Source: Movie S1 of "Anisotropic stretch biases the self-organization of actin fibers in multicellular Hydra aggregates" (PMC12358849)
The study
The authors dissociate the body columns of adult Hydra vulgaris (heads and feet cut away) into single cells and small clusters, pellet them by centrifugation into aggregates, and follow the aggregates over days. Dissociation erases the original arrangement of actin fibres. They image how actin fibres become arranged afterwards, and test physical perturbations of the tissue.

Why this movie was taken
It is a reference example of an unperturbed wild-type aggregate kept in water, to show its overall course over days. Imaging is bright-field, with one panel and no fluorescent marker, so actin is not visible; dense material looks dark against a bright background. The paper does not identify the loose material around the aggregate or the curved dark edge in the frame. The printed clock gives hours postaggregation (hpa), from 25.0 to 89.0 hpa; with 129 frames this is about 30 min per frame if evenly spaced. Scale bar 100 µm.

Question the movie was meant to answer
How do the size, outline and overall form of a wild-type aggregate change, if at all, over this period, and when?

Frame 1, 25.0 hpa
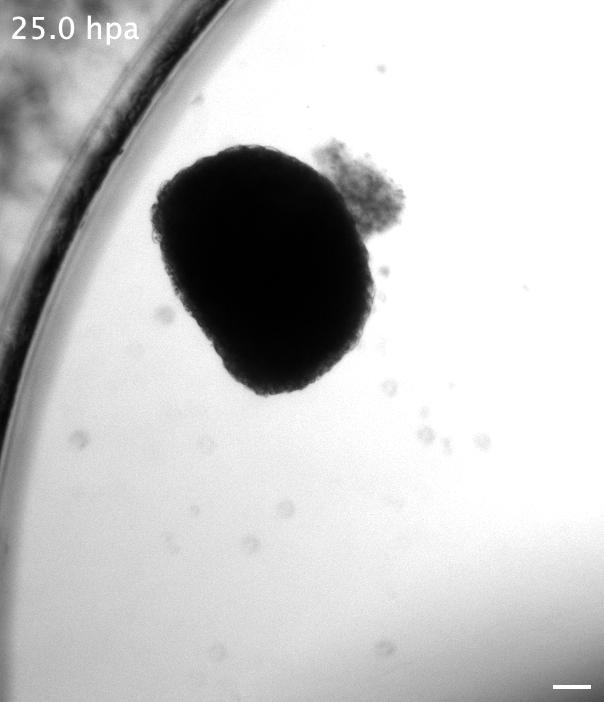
An adult Hydra is a two-layered tube: ectodermal and endodermal epithelial cells sit on either side of an extracellular matrix, the mesoglea, and both layers are contractile through basal actin fibres, lengthwise in the ectoderm and circumferential in the endoderm. Interstitial-lineage cells such as neurons and stinging cells lie among them. Dissociation and pelleting scramble this arrangement, including the body axis. In other studies, aggregated cells first sort into an outer ectoderm and inner endoderm, then form a hollow sphere whose cavity takes up fluid, swells and periodically ruptures, before new heads and body axes emerge over days. This unperturbed aggregate should show when such changes of form occur, though bright-field cannot reveal the actin fibres themselves.

At 25 hpa the cells already cohere as one compact, asymmetric ovoid, roughly 650–700 µm long and 500–550 µm across, with no tentacles or other recognisable body parts. Its margin is continuous but finely bumpy, consistent with a surface epithelium that is probably sealed or nearly so. The tissue is too opaque to show whether the layers have sorted or a cavity has opened. Loose granular material beside it is probably shed or unincorporated cells, common after dissociation, but its identity is unconfirmed.

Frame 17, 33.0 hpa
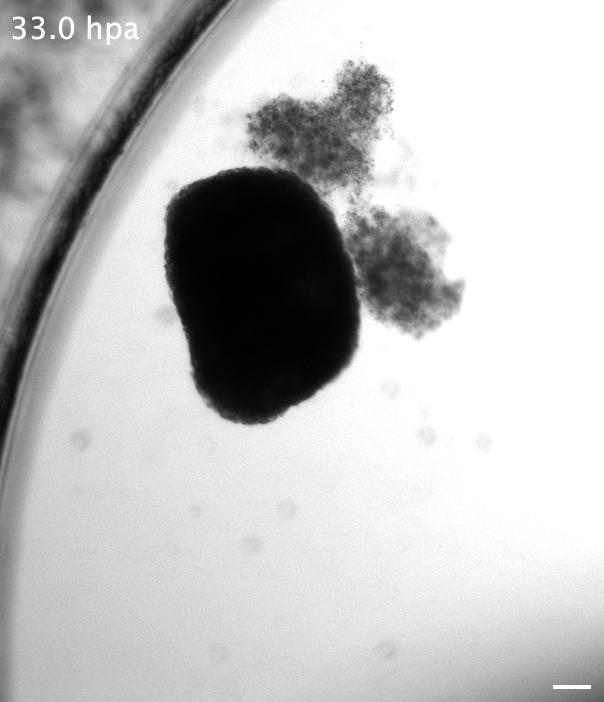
The aggregate appears to be a closed epithelial shell around a fluid-filled cavity, which inflates and then vents. A pale patch already marks one shoulder at 25.5 hpa; by 26 hpa it has gone and a granular clump emerges there, so a first, small release falls in that half hour. The body then fills for hours: from 27.5 to 30.5 hpa its silhouette grows by about 13% and a paler zone opens inside one flank, as expected where fluid stretches the wall thin. Between 30.5 and 31 hpa the silhouette drops by about 24%, the wall goes dark, and a dense granular plume trails from a drawn-out point on that flank. Slow filling followed by sudden loss fits osmotic water uptake ending in rupture, perhaps aided by contraction. The hole itself is not seen; in other Hydra spheroids rupture holes reseal within about 10 min (PMC11925399), too fast for half-hourly frames. The loose material is therefore more likely debris or cells expelled from inside than leftovers of dissociation.

The margin is continuous again by 31.5 hpa, suggesting resealing. By 33 hpa a faint pale patch and slight enlargement probably mark refilling. The body remains asymmetric, without tentacles.

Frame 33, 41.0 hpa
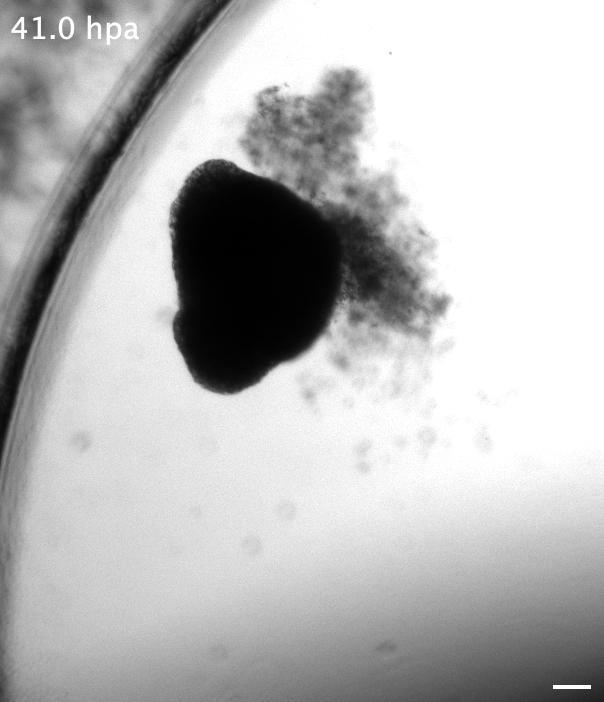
The aggregate keeps cycling through filling and venting, and it loses material as it does so. The faint patch at 33 hpa was real refilling: by 35.5 hpa the body reaches about 560 by 700 µm and light passes through the side facing the debris, so the cavity there has probably expanded and thinned the tissue. Between 35.5 and 36 hpa its silhouette falls by about 21%, to roughly 465 by 615 µm, the pale zone darkens and fresh particles scatter beside that flank. It partly reinflates by 38.5 hpa, then loses about 17% by 39 hpa as more material appears. Extra material at 41 hpa, when the body is only about 450 by 580 µm, suggests a further small release.

Each loss falls within half an hour, whereas filling takes hours, which favours rupture over slow contraction. The silhouette at 41 hpa is about two-thirds of that at 35.5 hpa, perhaps because tissue has been expelled or the shell now leaks before it fills fully. Expulsion on the same side suggests a persistent weak spot, though no opening is visible and this need not be a future mouth. The deflated body is more irregular, with a paler, rounded bulge at one end and an indented opposite flank, perhaps from uneven contraction or wall thickness. No tentacles are evident.

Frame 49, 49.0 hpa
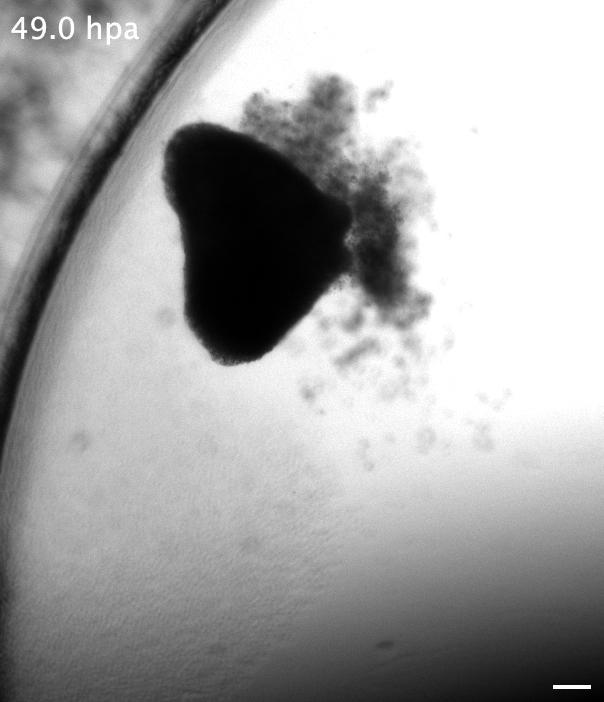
The aggregate still fills and empties, in smaller and more frequent cycles, while its compact body becomes three-cornered. A faint light zone inside the debris-facing wall peaks at 43.5 hpa, and the silhouette then shrinks by about 16% over an hour as the granular cloud beside it expands. A clearer arc fills that side by 47 hpa and vanishes within half an hour with a loss of about 13%; the body refills by 48.5 hpa and drops about 14% by 49 hpa. These last two losses leave little or no measurable new debris, so mostly fluid may escape, although contraction that thickens the wall could contribute. Earlier collapses cost 17–24%. In other Hydra spheroids a change to smaller, faster cycles marks a weak spot and early mouth that release fluid at lower pressure (PMC12286253); half-hourly frames on one aggregate can only suggest this here.

By 49 hpa the debris-facing flank has drawn out into a blunt, notched projection, and the opposite flank's sharp indentation has become a smooth concavity. The notch lies on the side that expelled material, so it could be the weak spot puckering after a release or an early mouth region; one frame cannot decide. The smoother outline suggests a better-integrated epithelium. Coordinated contraction could produce the corners, or they could be early body-axis outgrowths, which should persist. No tentacles are visible.

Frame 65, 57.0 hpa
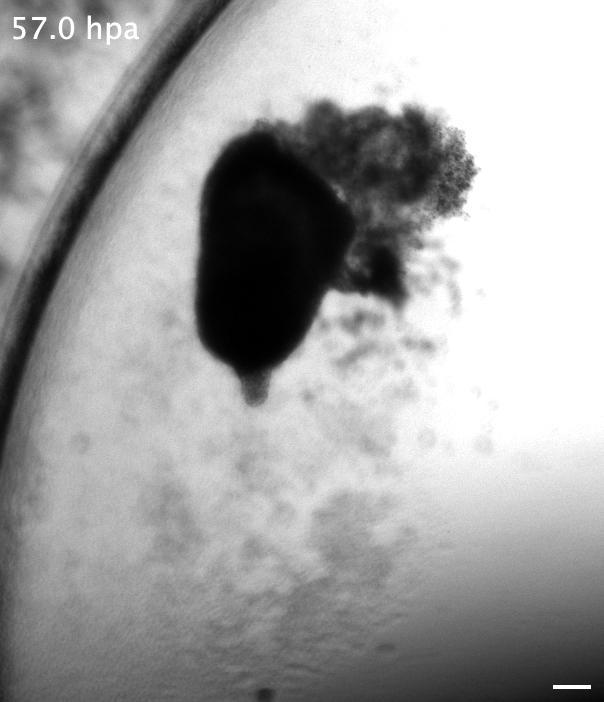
The aggregate keeps venting in short cycles and begins what is probably its first lasting outgrowth. At 50.5 hpa a pale arc inside the debris-facing wall suggests a filled cavity. By 51 hpa the body is bent into a bean, its opposite flank sharply indented, and a large, dense granular clump lies against the debris-facing wall; half an hour later the indentation is nearly gone. So brief a deformation suggests that strong contraction accompanied this expulsion. The cavity pales again by 53 hpa, darkens as the silhouette falls about 17% by 53.5 hpa, and a loss of about 10% follows by 55 hpa. Neither adds an obvious large clump, so these were probably mainly fluid.

At the far end of the long axis, a slight bump at 51.5 hpa becomes a clear nub by 53 hpa and reaches roughly 75–90 µm by 57 hpa. Its persistence, smooth edge and paler, thinner tissue fit an early tentacle, which elsewhere arises as an epithelial evagination near a new head organiser. A foot or an extruded cell plug remains possible.

The body, now about 410 by 650 µm, has lost its upper corner and opposite concavity, so those were probably transient. A rounded granular knob near the notch, present from about 50.5 hpa, crumbles between 55.5 and 56.5 hpa, so it was more likely extruded debris than a mouth or bud.

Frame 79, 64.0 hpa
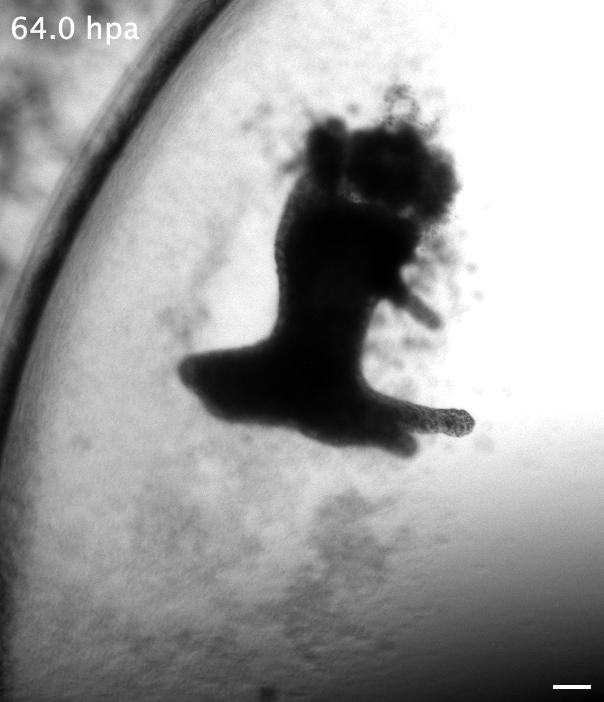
The aggregate stops being a simple sac and becomes a branched, moving animal. Up to 60.5 hpa it still alternates between wide outlines with a paler centre and narrow dark ones, emptying by 58 and 59.5 hpa. A second nub appears at the opposite end by 58 hpa, shortens by 59 hpa and reaches roughly 100 µm by 59.5 hpa, so it may already contract or roll in and out of view. Between 60.5 and 61 hpa the body abruptly reorients and draws out a column with two slender processes at one end; by 61.5 hpa another emerges beneath the dense clump on the debris-facing flank. They appear already formed, so they were probably contracted or hidden before. One of the pair may be the first nub, which lay at that end; the second nub is still faintly visible at the other end at 61 hpa.

By 64 hpa one process is about 250 µm long, with a speckled tip that may hold stinging-cell batteries. Such slim, extending processes are almost certainly tentacles. Their separate sites suggest more than one head-organising region. The thicker arm opposite the pair could be another body axis or a foot.

The column narrows to about 210 µm, probably by coordinated contraction along organised fibres.

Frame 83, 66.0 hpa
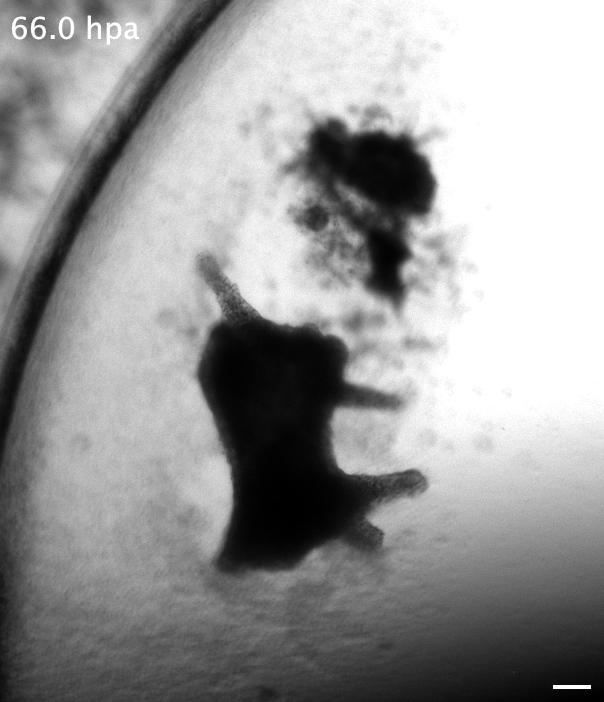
The regenerating animal pulls free of its expelled material and shows tentacles at both ends. Around 65 hpa the body withdraws while the dense clumps stay behind, and a slender, speckled tentacle stands clear of the vacated end. It is about 200 µm long by 66 hpa, so it was probably already formed and hidden by the debris; its place suggests it is the second nub, which last showed at this end around 61 hpa. With the flank tentacle it may belong to one head, with the pair at the other end marking a second; the lumpy edge between the first two could be tentacle buds or a developing mouth cone.

The dense clump beside the flank tentacle stays put as the tentacle leaves, so the two only overlapped.

The tentacles change angle and length within half an hour, probably reflecting working contractile epithelia. Between 65.5 and 66 hpa the thick arm shortens abruptly while its tip barely moves and the body becomes stouter. Its tip may be an adhering foot, but contraction of an unattached arm is also possible.

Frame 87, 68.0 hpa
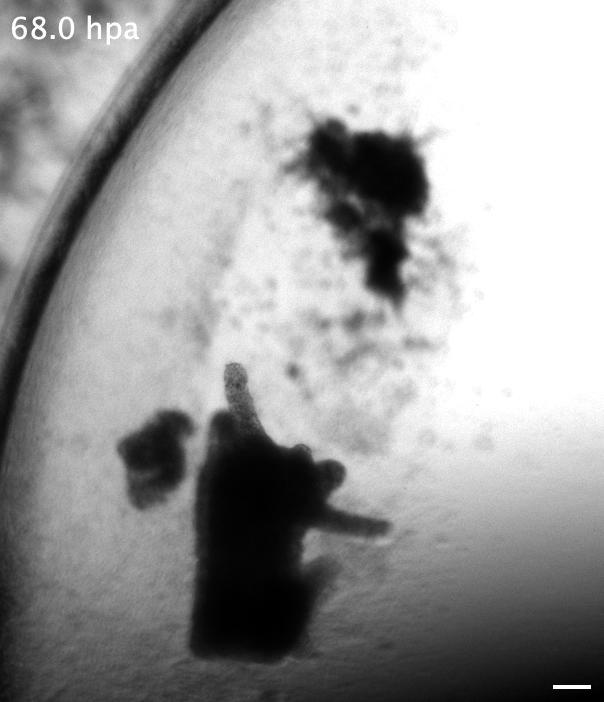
The animal bends, recovers and moves on as a coordinated whole, while probably adding tentacles to its debris-facing head. At 67 hpa the body hunches and the thick arm curls into a rounded stub. By 67.5 hpa the column and the pair of tentacles have re-extended, as expected of muscle-like epithelia working against fluid and an elastic matrix. The arm's tip shifts by well over 100 µm, which weakens my suggestion that it was a fixed, adhering foot.

Between the two longer tentacles at that end, low bumps sharpen into rounded nubs, one about 70 µm across by 68 hpa. Their persistence through these movements favours tentacle buds over a mouth cone.

By 68 hpa the animal has moved farther from its debris and lies beside a new dense clump roughly 190 by 260 µm, absent half an hour earlier. It probably expelled this, through either a mouth or a rupture; no opening is visible. The thick arm and most of the pair disappear together while the trunk, about 620 µm long, becomes a straight-sided block. The body has therefore probably turned about its long axis, pointing them toward or away from the viewer, though contraction may contribute.

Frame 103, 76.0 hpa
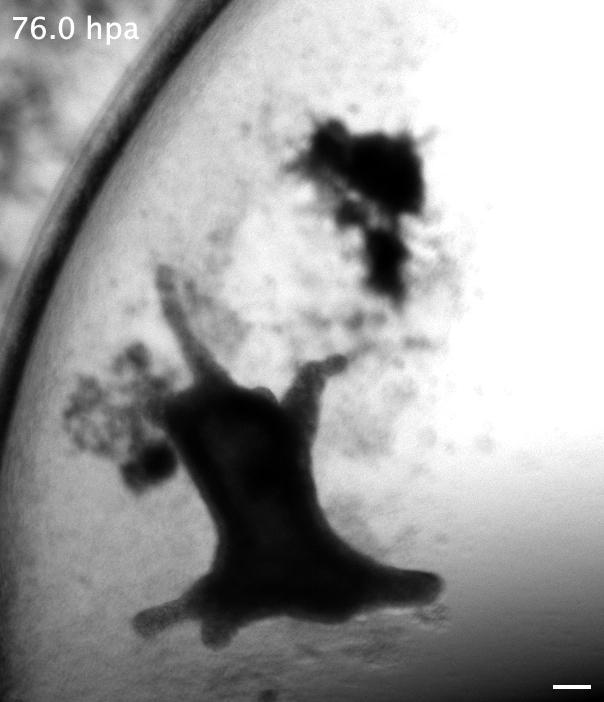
The animal rolls over, refills and settles into a waisted column with tentacle-like processes at both ends, which contracts and re-extends. By 68.5 hpa it has unfolded, but the thick arm and the pair have swapped sides, so the body has probably turned about halfway round its long axis. This may also explain why most of the nubs I called buds leave view, with one low bump later showing on the rim; their loss is no evidence against budding, but I can no longer match each tentacle to its earlier self. From 68 to 70.5 hpa the trunk widens and its centre steadily pales, so the gastric cavity has probably refilled after the expulsion.

At 73.5 hpa the trunk shortens by about 100 µm and widens at the waist from roughly 275 to 380 µm; an hour later it is slim again. A similar squat at 70 hpa reverses within half an hour. Such shortening at little apparent change in silhouette area fits aligned lengthwise fibres in the ectoderm, though actin itself is unseen.

Processes at both ends persist, supporting two head regions and no obvious foot; the thick arm's identity stays open. A slender flank tentacle shows faintly at 72.5 hpa, clearly at 74.5 hpa and is hidden by 76, so visible counts are minimums.

The expelled clump loosens into granules around a dense remnant, consistent with dying cells dispersing.

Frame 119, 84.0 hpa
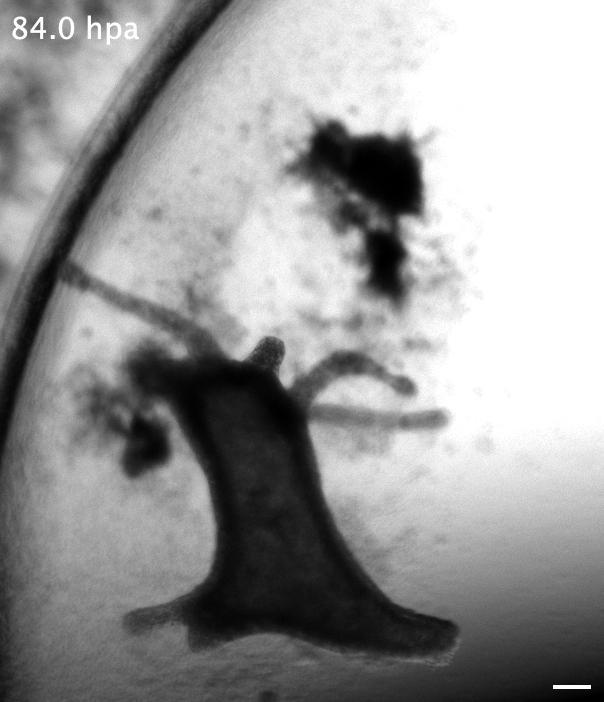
The animal now alternates between long, pale and short, dark forms around its gastric cavity, while its debris-facing head probably completes another tentacle. The trunk squats at 78, 79.5 and 81.5 hpa and re-extends each time, from a block about 560 µm long at 81.5 hpa to a long column half an hour later; it shortens again and by 84 hpa reaches roughly 750 µm with a waist near 300 µm. In the long form the trunk pales between two darker, even margins, as a fluid-filled, two-walled tube would when its lengthwise fibres relax. Adult Hydra likewise cycles between elongation and contraction bursts, more often in dilute medium, where water may build up faster (PMC7452734); half-hourly frames probably miss many of its cycles.

The low bump on the head rim is a knob by 82 hpa and a speckled finger nearly 100 µm long by 84 hpa, shortening somewhat whenever the trunk contracts. This strengthens the tentacle-bud reading. The slender flank tentacle reappears from 76.5 hpa at changing levels and at 84 hpa emerges close to this head, so it probably roots there, overlapped by the trunk.

The thick arm now continues the trunk smoothly and ends bluntly with a granular fringe, perhaps a foot with adhering mucus, though its tip still shifts over 100 µm.

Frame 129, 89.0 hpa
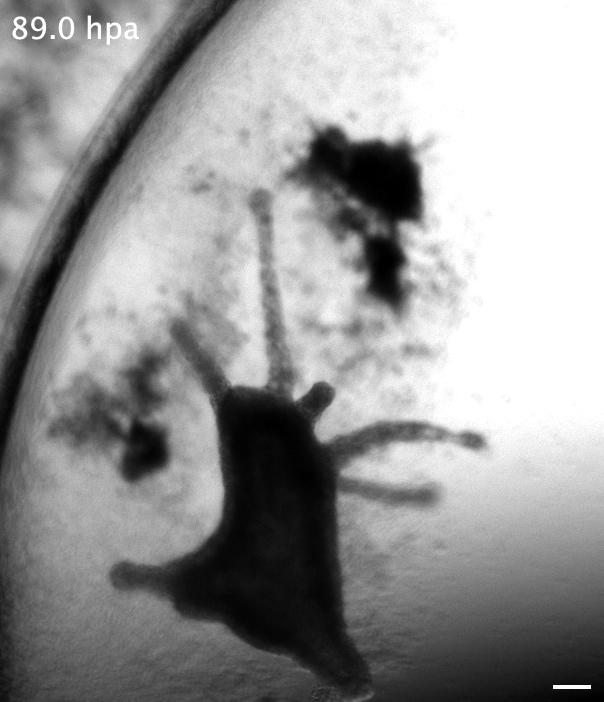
The animal now behaves like a young polyp with one well-developed head, though its opposite end still forks. The head's tentacles swing and change length but keep their order around the rim, so they probably have fixed roots. The longest reaches about 540 µm by 89 hpa. As the head withdraws from its debris after 88 hpa, another appears at the corner that had been drawn toward the clump, about 215 µm long by 89 hpa and probably hidden or stuck there before, making at least five. The newest finger shrinks to a low bump as the trunk squats at 84.5–85 hpa and is back by 85.5 hpa at up to about 100 µm, so it already contracts but may still be immature.

The trunk re-extends fully by 85.5 hpa and again by 87.5 hpa. After each its silhouette drops by more than a fifth within half an hour and its pale centre dims, most strongly at 88 hpa, perhaps through contraction expelling fluid by a mouth; turning may contribute, and neither mouth nor new debris is seen.

Opposite the head, the thick arm shortens at 88 hpa, then tapers in a new direction, still carrying granules at its tip; a sticky foot remains plausible. The former pair is now one persistent process beside a low bump, weakening my case for a second head.

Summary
Dissociated Hydra cells rebuild a closed epithelial shell, which probably fills with water by osmosis, vents and reseals. Later, patterned outgrowth and muscle-like epithelial contraction turn it into a polyp. At 25 hpa the cells already form one compact ovoid. It then swells over hours and shrinks within half an hour to an hour, first by 17–24% of its silhouette about every 3–5 h, often leaving new granular material at one flank, then by about 10–17% every 1.5–3 h, often with little new debris. No opening is seen. Its outline smooths and becomes three-cornered by 49 hpa. Nubs grow at one end from 51.5–53 hpa and at the other from 58 hpa, while venting continues. Between 60.5 and 61 hpa the body abruptly reorients and draws out a column with slender processes. From about 65 hpa it pulls away from its debris, expels another clump by 68 hpa, apparently rolls about its long axis by 68.5 hpa, and thereafter shortens and re-extends repeatedly, as coordinated contractile layers would. A paler trunk from about 69–70 hpa, clearest at 84 hpa, probably marks the gastric cavity. By 89 hpa one end carries at least five tentacles, while the other still forks.

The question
The movie answers the question clearly for overall form, but only partly for size. A compact ovoid of about 650 by 500 µm (25.0 hpa) swells and collapses, narrowing to about 410 by 650 µm (57 hpa), and remains largely a simple sac. Lasting outgrowths begin around 53 hpa, and the main transition falls at 60.5–61 hpa; the 64.0 frame shows the resulting branched column. The 76.0 and 89.0 frames show a tentacled, elongated animal. The silhouette narrows and lengthens, but true volume cannot be measured because the body rotates, contracts and loses material. Mouth, foot and tissue layers are not resolved, and this is one aggregate.

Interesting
1. The collapses become smaller and more frequent from about 43 hpa, before the first nub. Other Hydra spheroids switch in this way when an early mouth lowers the release pressure (PMC12286253, PMC8664257). The releases on one flank, and the many-tentacled head later at the debris-facing end, would fit such a weak spot becoming the head. My confidence is low, because half-hourly frames may miss cycles and the reorientation breaks the correspondence. Faster imaging of a Wnt3 reporter line with the rupture site photolabelled would test it.

2. The end opposite the main head shows two processes at 64–76 hpa but one beside a low bump at 89 hpa, while a thick arm persists. A weaker second head may be losing to the dominant one, with the arm becoming a foot. My confidence is low to moderate, since contraction and rolling hide tentacles. Longer imaging, Wnt3 reporting and foot peroxidase staining would distinguish these.

3. Formed processes appear within half an hour at 60.5–61 hpa, far faster than the earlier nubs grew. The body was already narrowing and refilling, and its nubs changing length, from 57.5 hpa, so contractile coordination may build up before it unfolds outgrowths that formed unseen. I am moderately sure that unfolding, rather than growth, explains the speed. Calcium and actin imaging from several angles would test it.

